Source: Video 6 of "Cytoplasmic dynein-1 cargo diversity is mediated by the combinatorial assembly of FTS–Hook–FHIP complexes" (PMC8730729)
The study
Dynein is the motor that carries many cargos toward the minus ends of microtubules. The authors ask how one motor can serve so many cargos, studying adaptor complexes built from FTS, Hook and FHIP proteins in human cells and with purified proteins. Human cells have three Hooks (Hook1, Hook2, Hook3).

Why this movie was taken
It is one of a set in which each Hook protein is imaged together with a marker of a candidate cargo. Live human U2OS cells were transiently transfected with GFP-Rab5B, an early endosome marker, and HaloTag-Hook3 labelled with the far-red dye JF646. Left panel: Rab5B (grey). Middle panel: Hook3 (grey). Right panel: merge, Rab5B green and Hook3 magenta; overlap of the two colours appears white. Single-plane spinning-disk confocal images, with the two lasers triggered in synchrony. The methods give one image every 500 ms for 30 s; the printed clock runs from 0.00 to 29.16 s. Scale bar 5 µm.

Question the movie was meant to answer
How is Hook3 distributed relative to Rab5B in a living cell, and how do the two signals behave over time?

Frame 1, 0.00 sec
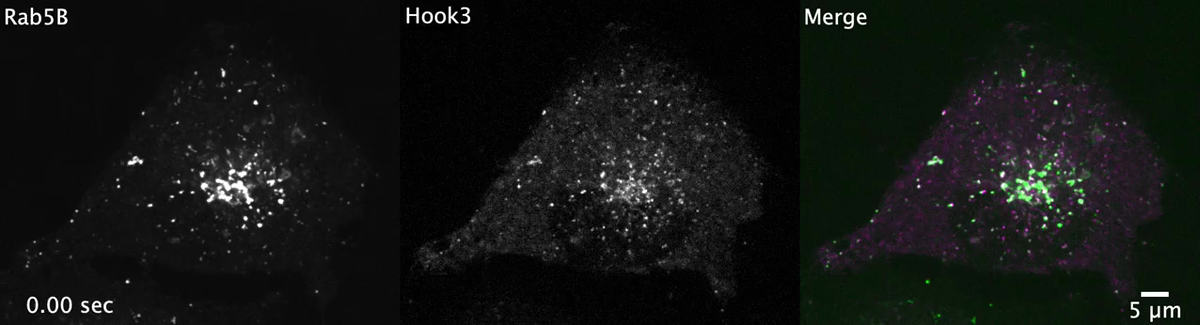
Early endosomes sort newly internalised cargo, and Rab5B, a small GTPase, marks their membranes. Dynein hauls such organelles along microtubules toward minus ends, which in interphase U2OS cells lie mostly near the centrosome beside the nucleus; kinesins pull the other way. Dynein needs an adaptor to bind dynactin and move processively. From other work, Hook3's N-terminal region engages dynein, while its C-terminal region binds FTS and FHIP1B, whose exposed face is predicted to bind Rab5 (PMC11996680). The movie asks whether Hook3 sits on Rab5B endosomes and whether the two travel together.

At the start, the cell holds its largest, brightest Rab5B endosomes in a juxtanuclear cluster, as expected if minus-end transport gathers them there, with smaller ones scattered out to the cell edge. Hook3 is divided between a diffuse, probably cytosolic pool and discrete puncta, dense in the same central region. Outside the cluster more than half of the Hook3 puncta coincide with Rab5B, including an elongated group near the cell margin; chance would give under a tenth. Inside the cluster the two patterns also match closely, and the match vanishes when one is displaced by under 1 µm, so crowding alone does not explain it. The ratio varies: central endosomes are Rab5B-rich, while some peripheral spots are relatively Hook3-rich, so adaptor load probably differs between endosomes, though expression and display scaling also matter.

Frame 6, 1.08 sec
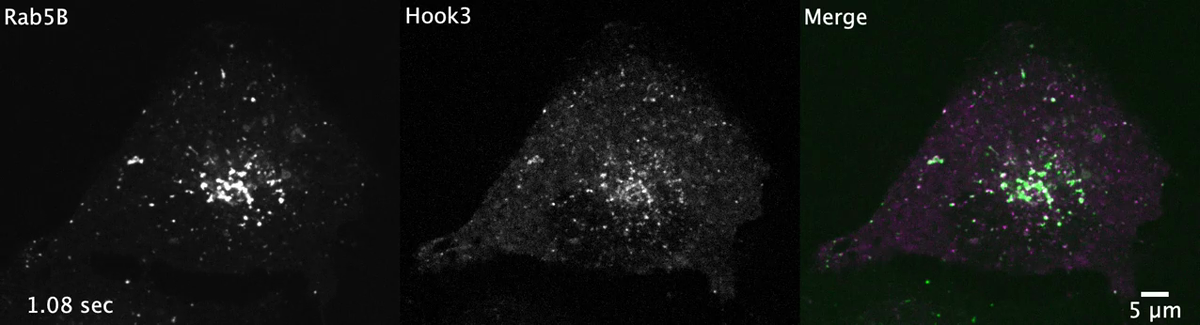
Most early endosomes hold their places over this second, while a few are already under way. The juxtanuclear cluster keeps its arrangement and so does the elongated peripheral group, although both carry Hook3. Binding of the adaptor is therefore not enough to set an endosome running; in other work the FTS–Hook3–FHIP1B complex folds into an autoinhibited form (PMC11996680), and balancing kinesins or tethers could also hold them.

Far out along the cell margin, a Rab5B endosome with Hook3 barely above the cytosolic background starts to run, covering about 1.7 µm obliquely toward the centre and reaching over 2 µm/s. Its motors may use an adaptor that is not labelled here.

Beside the cluster, a Hook3-rich endosome that also carries Rab5B moves roughly 1 µm inward and comes to rest against another Rab5B endosome, a plausible dynein-like step in speed and direction.

In the upper cytoplasm, an isolated endosome shifts about 0.7 µm, mostly in the second half-second, and its Rab5B and Hook3 move together. This is better evidence than static overlap that Hook3 is attached to that membrane. The shift is not toward the centre, so it does not show dynein transport.

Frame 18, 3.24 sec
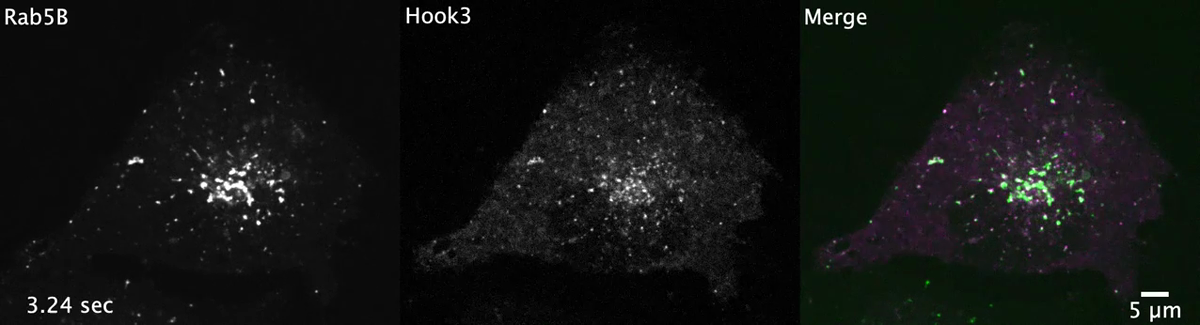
Fast runs now occur along the cell margin while most endosomes stay put. Two small Hook3-positive, faintly Rab5B-positive endosomes that lay close together just inside the margin leave in opposite directions. One covers about 4.5 µm at up to 3 µm/s or more, reaching a Hook3-bright endosome parked at the cell edge at 2.7 s; by 3.24 s the two are no longer resolved. The other goes about 3 µm the opposite way. Neither gets nearer the centre, so opposite motors, or one motor on microtubules of opposite orientation, would fit. The Rab5B endosome farther along the margin keeps running, about 4 µm at 2 µm/s and obliquely inward, still with little Hook3. Hook3 therefore rides on some fast carriers, but tagged Hook3 is not conspicuous on all of them.

The isolated upper endosome drifts slowly until 2.7 s, then comes back about half a micrometre toward the centre, with Hook3 bright throughout. Just outside the cluster, the bright Hook3 endosome that stepped inward and the elongated marginal group have not travelled.

Within the juxtanuclear cluster, fine Hook3 puncta shift locally with no net inward flow. Their mesh largely follows the Rab5B membranes, so much of the central Hook3 probably sits on endosomes, with a minority possibly on other membranes.

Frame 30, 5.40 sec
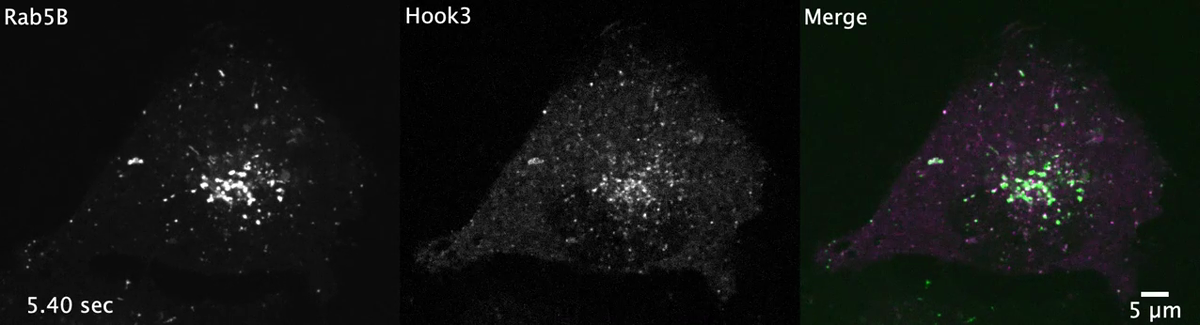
A long inward run crosses the outer cytoplasm. The Rab5B endosome from the cell margin leaves it and covers another 5 µm at about 2.3 µm/s, ending over 4 µm nearer the centre. In other cells, most long inward movements of Rab5 endosomes need dynein (PMC3167862). Tagged Hook3 on it stays close to the cytosolic background, so its motors may work with unlabelled endogenous Hook1 or Hook3, or another adaptor.

Other endosomes drift inward slowly and individually. Just outside the cluster, the bright Hook3 endosome elongates and shifts over half a micrometre toward it. Another, farther out and positive for both markers, advances about 1.4 µm in small steps, while a neighbour 1–2 µm away stays put. Such spot-by-spot control argues against bulk cytoplasmic flow. These slow advances, at 0.7 µm/s or less, suggest motors held back by opposing kinesin, drag or crowding.

The isolated upper endosome also creeps toward the centre, now stretched, and its Rab5B and Hook3 dim together. Deformation or leaving the focal plane explains a joint loss better than selective Hook3 release.

The elongated marginal group and the bright endosome at the cell edge keep their Hook3 without travelling, so adaptor presence still does not predict movement.

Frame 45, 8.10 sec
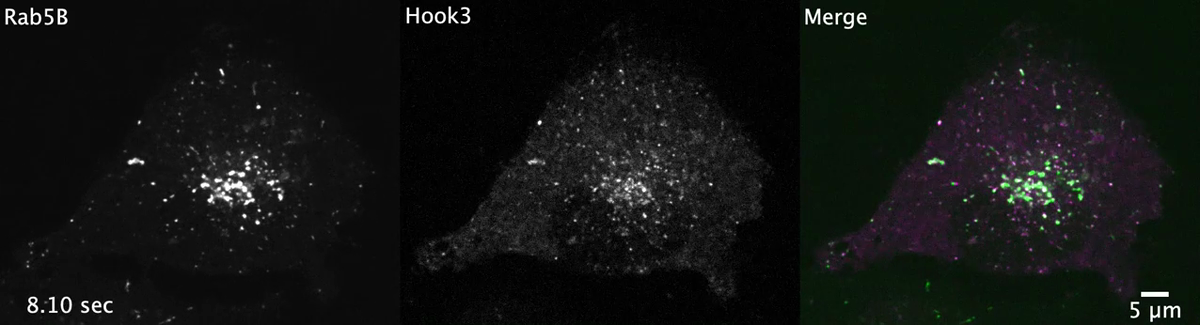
An endosome that had been parked at the cell edge now runs, showing that a Hook3-loaded membrane can switch quickly from rest to transport. It holds its place until about 6.5 s, starts moving by 7.0 s, covers more than 1 µm in the next half-second, then slows, for about 2 µm in all. Rab5B and Hook3 travel together, good evidence that Hook3 rides on this endosome. Hook3 was already bright on it before the run, so the trigger was probably motor engagement or release of a tether rather than fresh adaptor loading.

The run follows the cell margin, with almost no net approach to the centre. Without visible microtubules, dynein, kinesin or movement of the track itself all remain possible.

Two more endosomes head inward. Between the marginal group and the cluster, one bright in both markers comes into focus around 7 s and covers about 1.5 µm in the last half-second. On the far side of the cluster, a Rab5B endosome with only faint Hook3 runs nearly 3 µm, so inward transport again does not require bright tagged Hook3.

The isolated upper endosome becomes compact again and recovers most of its Rab5B and part of its Hook3, supporting deformation or focus change for the earlier joint dip. The marginal group and the juxtanuclear cluster stay largely in place.

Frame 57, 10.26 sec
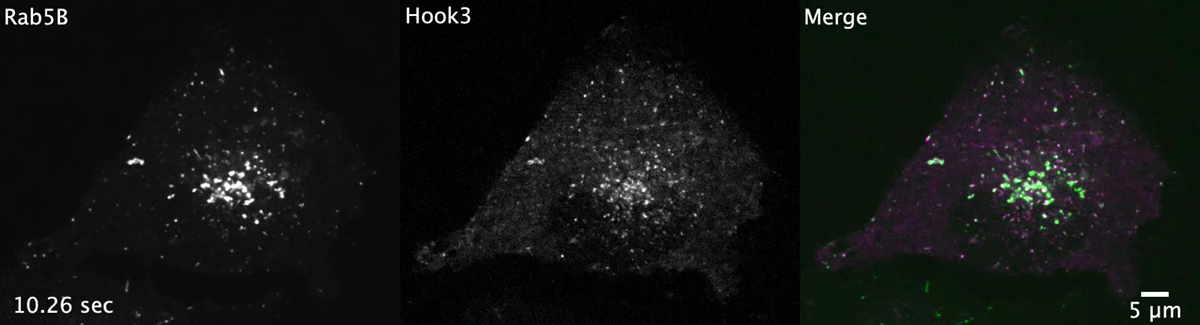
Two endosomes carrying both Hook3 and Rab5B make sustained, motor-like runs. The one at the cell edge had not finished: it covers another 3.4 µm or so along the margin, at about 1.4 µm/s and then nearly 2 µm/s, with both markers still together. Its distance from the juxtanuclear cluster barely changes, so motor identity remains open; from other work, Hook3 also binds the kinesin KIF1C, which can itself activate dynein (PMC11996680).

The second runs from the outer cytoplasm toward the cluster. It covers about 3.3 µm, slowing near 9.5 s and averaging 1.5 µm/s, with Rab5B and Hook3 both bright. Direction, speed and shared movement make this the clearest dynein-like run of a Hook3-loaded endosome so far, although dynein and the track are not visible.

Outside the cluster, two slower endosomes positive for both markers come together. The outer one closes a gap of about 1.5 µm and touches its stationary neighbour by 9.2 s. Short transport of this kind brings endosomes close enough to tether and fuse, which Rab5 effectors promote in other work (PMC514490); only contact is seen here.

The elongated marginal group and the cluster's large endosomes stay put.

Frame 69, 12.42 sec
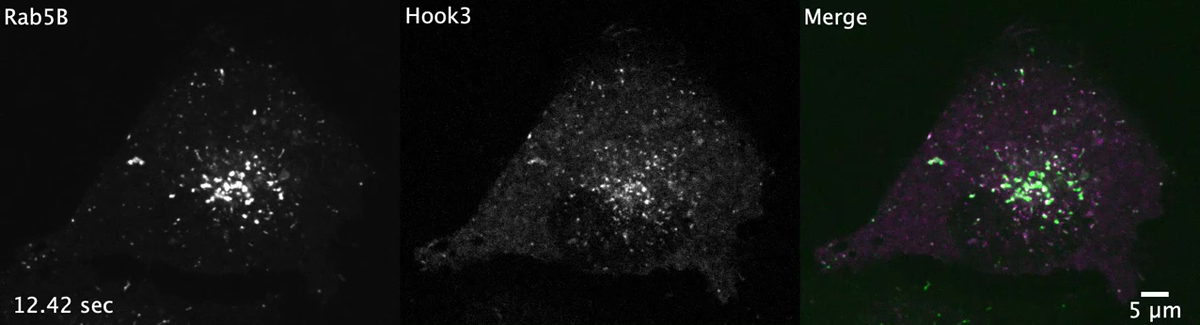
The endosome that raced along the cell margin comes to the end of its run. It travels nearly 1 µm farther until about 10.8 s, then reverses and drifts back about 1 µm by 12.42 s, slowing, still with strong Hook3 beside Rab5B. Hook3 therefore outlasts the run as well as preceding it, so transport probably ended through motor disengagement, an opposing motor or an obstacle, not adaptor loss. The reversal could also be recoil of a strained membrane or track.

Outside the juxtanuclear cluster, the two endosomes that had just touched draw into one compact body by about 11.9 s, and it keeps both markers. Their combined Rab5B is unchanged, as expected if the two simply joined; homotypic fusion is likely, but tight docking would look the same. The bright endosome that ran inward slows at the cluster's flank.

The marginal group keeps both markers and bends locally without travelling.

Several Hook3 puncta in the upper cytoplasm fade, and a slight focus change may contribute. It does not explain the isolated upper endosome, whose Hook3 falls by about a third while its Rab5B stays constant; Hook3 there may be starting to leave the membrane or to become thinly spread on it.

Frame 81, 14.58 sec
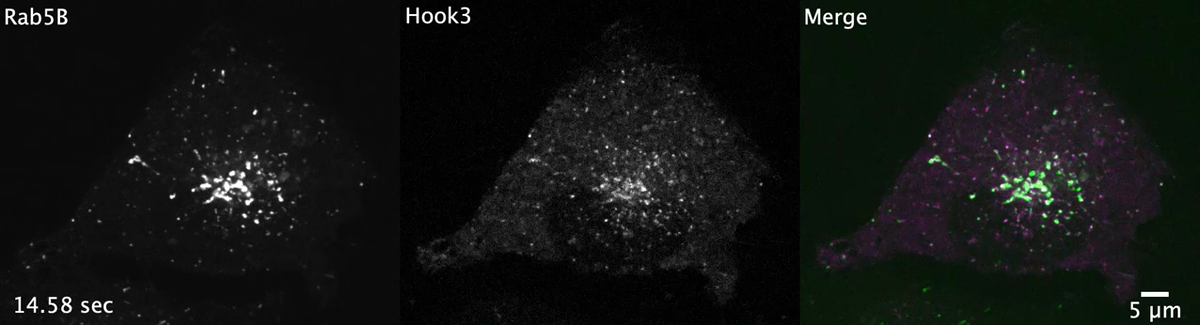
The elongated endosome group near the cell margin, parked until now, sends out a tubule toward the cell interior. After the group bends, a thin Rab5B-positive extension grows from one end from about 13.5 s and reaches roughly 2.5 µm by 14.58 s. Its tip meets a small Hook3- and Rab5B-positive endosome that was already waiting there. Motor pulling on a tethered or heavily loaded endosome probably draws the membrane out; in other work, sorting nexins recruit dynactin for dynein-dependent tubule elongation or scission (PMC4071412). The inward direction fits dynein. Hook3 is faint along the tubule, so parking did not mean that motors were absent, but Hook3 need not be the link.

The endosome at the cell edge and the joined endosome outside the juxtanuclear cluster stay in place with Hook3 still bright. A smaller endosome parked over the probable nucleus loses about half its Hook3 while keeping most of its Rab5B, just after another small Rab5B endosome brushes past it; the timing may be coincidence.

Within the cluster, Hook3 lines up in short curved threads, the clearest of them along an elongated Rab5B-rich membrane, so these threads are probably endosomal.

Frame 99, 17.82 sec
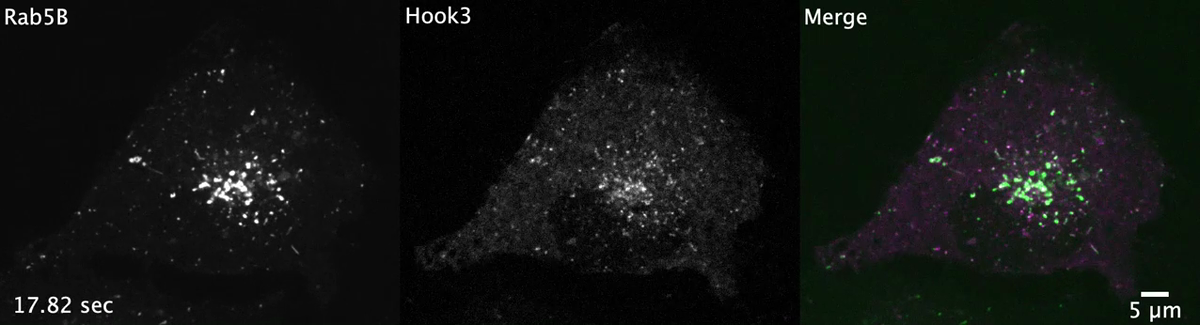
A rod-shaped Rab5B endosome, about 2 µm long, comes into focus near the margin opposite the elongated group and runs inward lengthwise. From 16.7 to 17.8 s it covers about 2.2 µm at 2 µm/s, and Hook3 lies along it and moves with it. A membrane drawn out along its direction of travel fits motors pulling from its front end, and the direction fits dynein. Ahead of it, a Rab5B–Hook3 endosome that had been a compact spot stretches into a short rod without travelling.

The tubule from the marginal group persists. Its small neighbour moves off, and the tubule lengthens to about 4 µm as a thin Rab5B thread with little detectable Hook3, while the group keeps both markers and begins to look ring-like. The membrane is therefore held under tension for seconds, neither retracting nor clearly breaking.

The joined endosome outside the juxtanuclear cluster keeps its position and bright Rab5B. Its Hook3 dips by about a quarter near 16–17.5 s and remains clear, so this gives no evidence of release; rotation of a Hook3 domain or exchange with the cytosolic pool would suffice.

Within the cluster, large endosomes largely remain in place while fine Hook3 puncta keep shifting.

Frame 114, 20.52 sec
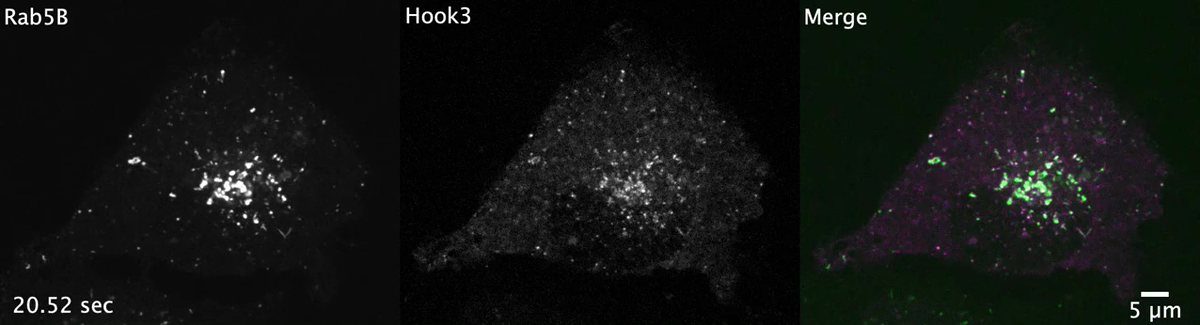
The Rab5B–Hook3 rod continues inward and runs into another stretched endosome. It travels about 4 µm toward the juxtanuclear cluster: near 2.5 µm/s until about 18.9 s, when it meets the short rod lying across its path, then well under 1 µm/s. The two form first a Y and then a V. The second arm was there before the rod arrived and stays in place, so the V is probably two touching tubules rather than one bent membrane. Contact or crossing microtubules may hold the moving one back. Hook3 marks both arms, more strongly the moving one, and follows it throughout, which fits a Hook3-loaded membrane pulled by dynein.

The joined endosome outside the cluster carries clear Hook3, strong near 19 s, without moving, so a good load of adaptor again does not start transport.

The marginal group has opened into a ring-like outline with both markers, perhaps an endosome swollen enough to show its lumen or a ring of small ones. Its inward tubule weakens and shortens but is still visible at 20.52 s, so tension on the group has probably eased rather than ended. The cluster's large endosomes stay in place while its fine Hook3 puncta keep shifting.

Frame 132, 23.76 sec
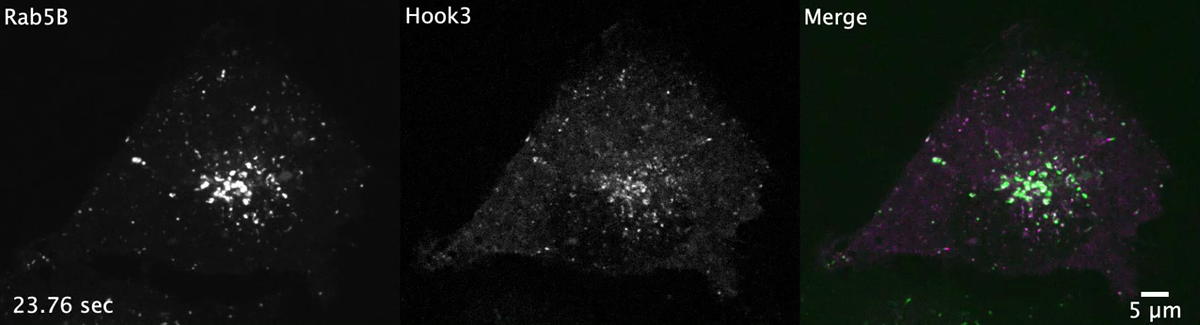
The moving Rab5B–Hook3 rod breaks free of the one it was touching and finishes its run. The V splits by 21.06 s; one arm stays where it was, while the other covers about 3 µm more at up to 2.9 µm/s and comes up against a large Rab5B endosome at the edge of the juxtanuclear cluster by about 22.5 s. Its Hook3 goes with it. Such delivery could end in fusion, but only contact is resolved. The quick speeding-up after separation suggests that the neighbour or its track had been the obstacle.

Along the lower margin, two Hook3-bright endosomes with some Rab5B move in opposite directions and meet near 23.2 s. The brighter goes about 2 µm inward; the other goes about 1 µm outward. Their brightness suggests that they pass rather than bounce, so organelles a micrometre apart are driven separately.

The marginal group closes its ring into a compact body with a smaller lobe at the base of its tubule, which shortens by 23.2 s.

Hook3 on the joined endosome outside the cluster fluctuates mildly. The isolated upper endosome differs: little more than a third of its starting Hook3 remains, with Rab5B nearly unchanged. That is more than general bleaching, so Hook3 has probably left it.

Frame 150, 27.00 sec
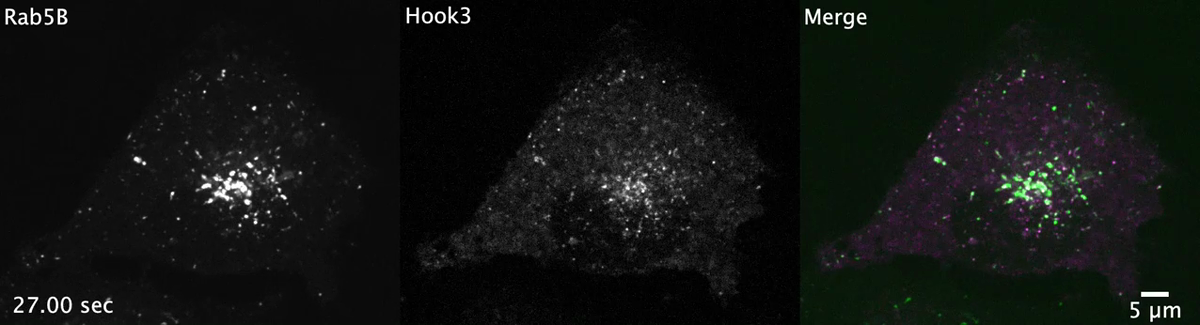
Several Hook3-loaded endosomes run at once, mostly inward. Along the lower margin, beside the probable nucleus (the Hook3-poor region), the brighter of the two that had met covers about 5.4 µm at 2 µm/s and reaches a stationary Hook3 patch by 26.5 s. The other keeps moving outward until 24.3 s, then reverses and follows the same path for nearly 5 µm at up to 3.5 µm/s, stopping just short. Both carry faint Rab5B. One endosome thus seems to move both ways with Hook3 aboard, as expected if opposing motors share it; vesicles carrying purified dynein and kinesin-3 also reverse (PMC10662051).

From the outer cytoplasm on the far side of the cluster, an endosome bright in both markers runs about 6.6 µm inward at 2 µm/s, a strong dynein-like example.

In the upper cytoplasm, a Hook3-bright spot with faint co-moving Rab5B goes about 2 µm away from the cluster by 25.4 s, then stays almost still. A kinesin or an unusually oriented microtubule would explain it.

The joined endosome outside the cluster retains Hook3 and stretches from about 26.5 s, probably under renewed pulling. The marginal group changes shape without travelling, and a curved Hook3 structure persists in the cluster.

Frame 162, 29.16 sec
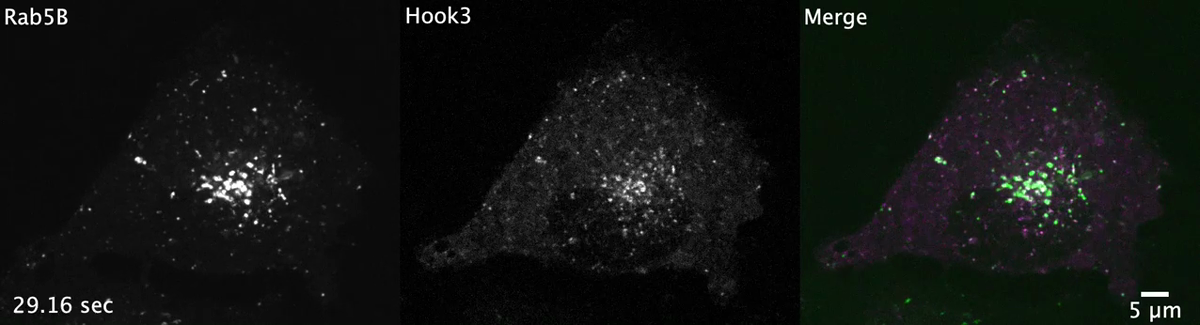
Runs continue to the end while the overall endosome arrangement persists, so transport is controlled organelle by organelle. The endosome bright in both markers that was running in from the far side turns at the cluster's outer edge and covers another 3.4 µm at 1.3–2.5 µm/s. It comes to within a short distance of the large Rab5B endosomes there, with Hook3 and Rab5B still together. In the thin protrusion at the other end of the cell, a Rab5B endosome runs about 5.4 µm inward at around 3 µm/s with little detectable Hook3, then stops by 29.16 s. Dynein could drive both, using tagged Hook3 on one and an unlabelled adaptor on the other.

The joined endosome outside the cluster stays stretched until 28.6 s and begins to shorten by 29.16 s; its Hook3 dips around 28 s and returns. A pull that fails to dislodge it, or rotation, explains this better than lasting adaptor release. The isolated upper endosome, by contrast, keeps bright Rab5B with only about a quarter of its original Hook3.

The marginal group keeps both markers without travelling. Over the movie, Hook3 accompanied many moving Rab5B membranes but also marked parked ones, and some fast endosomes carried little of it. Its presence therefore seems compatible with transport but not enough to trigger it.

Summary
Early endosomes in this cell are moved one at a time: most hold their places for seconds, while others make motor-like runs of several micrometres at about 1.5–3 µm/s. Dynein probably gathers many of them, because most of the long runs head inward and the largest Rab5B endosomes form a juxtanuclear cluster that persists from 0.00 to 29.16 s. In other cells, most long inward movements of Rab5 endosomes need dynein (PMC3167862). Hook3, which can link dynein to membrane through FTS and FHIP (known from other work), occupies a diffuse pool and puncta, many of them on Rab5B membranes.

Endosomes with both markers ran inward at 7.5–11 s, at 16.7–22.5 s (a rod that paused against another tubule, about 9 µm in all) and from about 23 s to the end. An endosome at the cell edge, already Hook3-bright at rest, ran along the margin from about 7 to 10.8 s, then drifted back. Other inward runs, at 0–5.4 s and 26.5–28.6 s, carried little tagged Hook3. Two endosomes outside the cluster joined at about 9–12 s. The marginal group never travelled but sent out a tubule from 13.5 s that lasted about 10 s. Neither motors nor microtubules were visible.

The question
The movie answers this largely. Hook3 is partly cytosolic and partly on Rab5B endosomes. Outside the cluster about 56% of Hook3 puncta coincide with Rab5B, against about 6% by chance; inside it the two patterns also match closely, and the match disappears with a shift of under 1 µm. The same comparison in the companion movie of Hook2 with Rab5B gives no more than chance, so the overlap is not an optical effect. Shared movement confirms the association: the edge endosome, the inward rod and the bright inward endosomes all carried both markers. The two can also part: one isolated endosome lost about three quarters of its Hook3 over the movie while keeping its Rab5B. Hook3 persists on parked endosomes, so its presence does not predict movement. Both proteins are introduced by transfection, endogenous Hooks are unlabelled, and one cell cannot show that Hook3 drives the transport.

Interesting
1. Hook3 was bright on the edge endosome before, during and after its run, while some fast endosomes carried little of it. Motor engagement or tether release, not adaptor loading, may gate transport; in other work the FTS–Hook3–FHIP1B complex is autoinhibited until KIF1C opens it (PMC11996680). I am moderately confident. Endogenously tagged Hook3 imaged with dynein or dynactin, with acute dynein or KIF1C inhibition, would test it.

2. The marginal group held a tubule up to about 4 µm long without travelling, so motors may pull membrane from a tethered endosome. Confidence is fairly high for the tubule and low for its cause. Imaging with a sorting-tubule marker (SNX1), microtubules and actin, before and after dynein inhibition, would help.

3. Along the lower margin, an endosome with Hook3 moved outward until 24.3 s, then reversed and followed another one inward. Hook3 may stay aboard while dynein and a kinesin such as KIF1C alternate. Confidence is moderate, because the two endosomes met near 23.2 s and identities could be exchanged. Faster imaging with labelled microtubules and KIF1C depletion would test this.

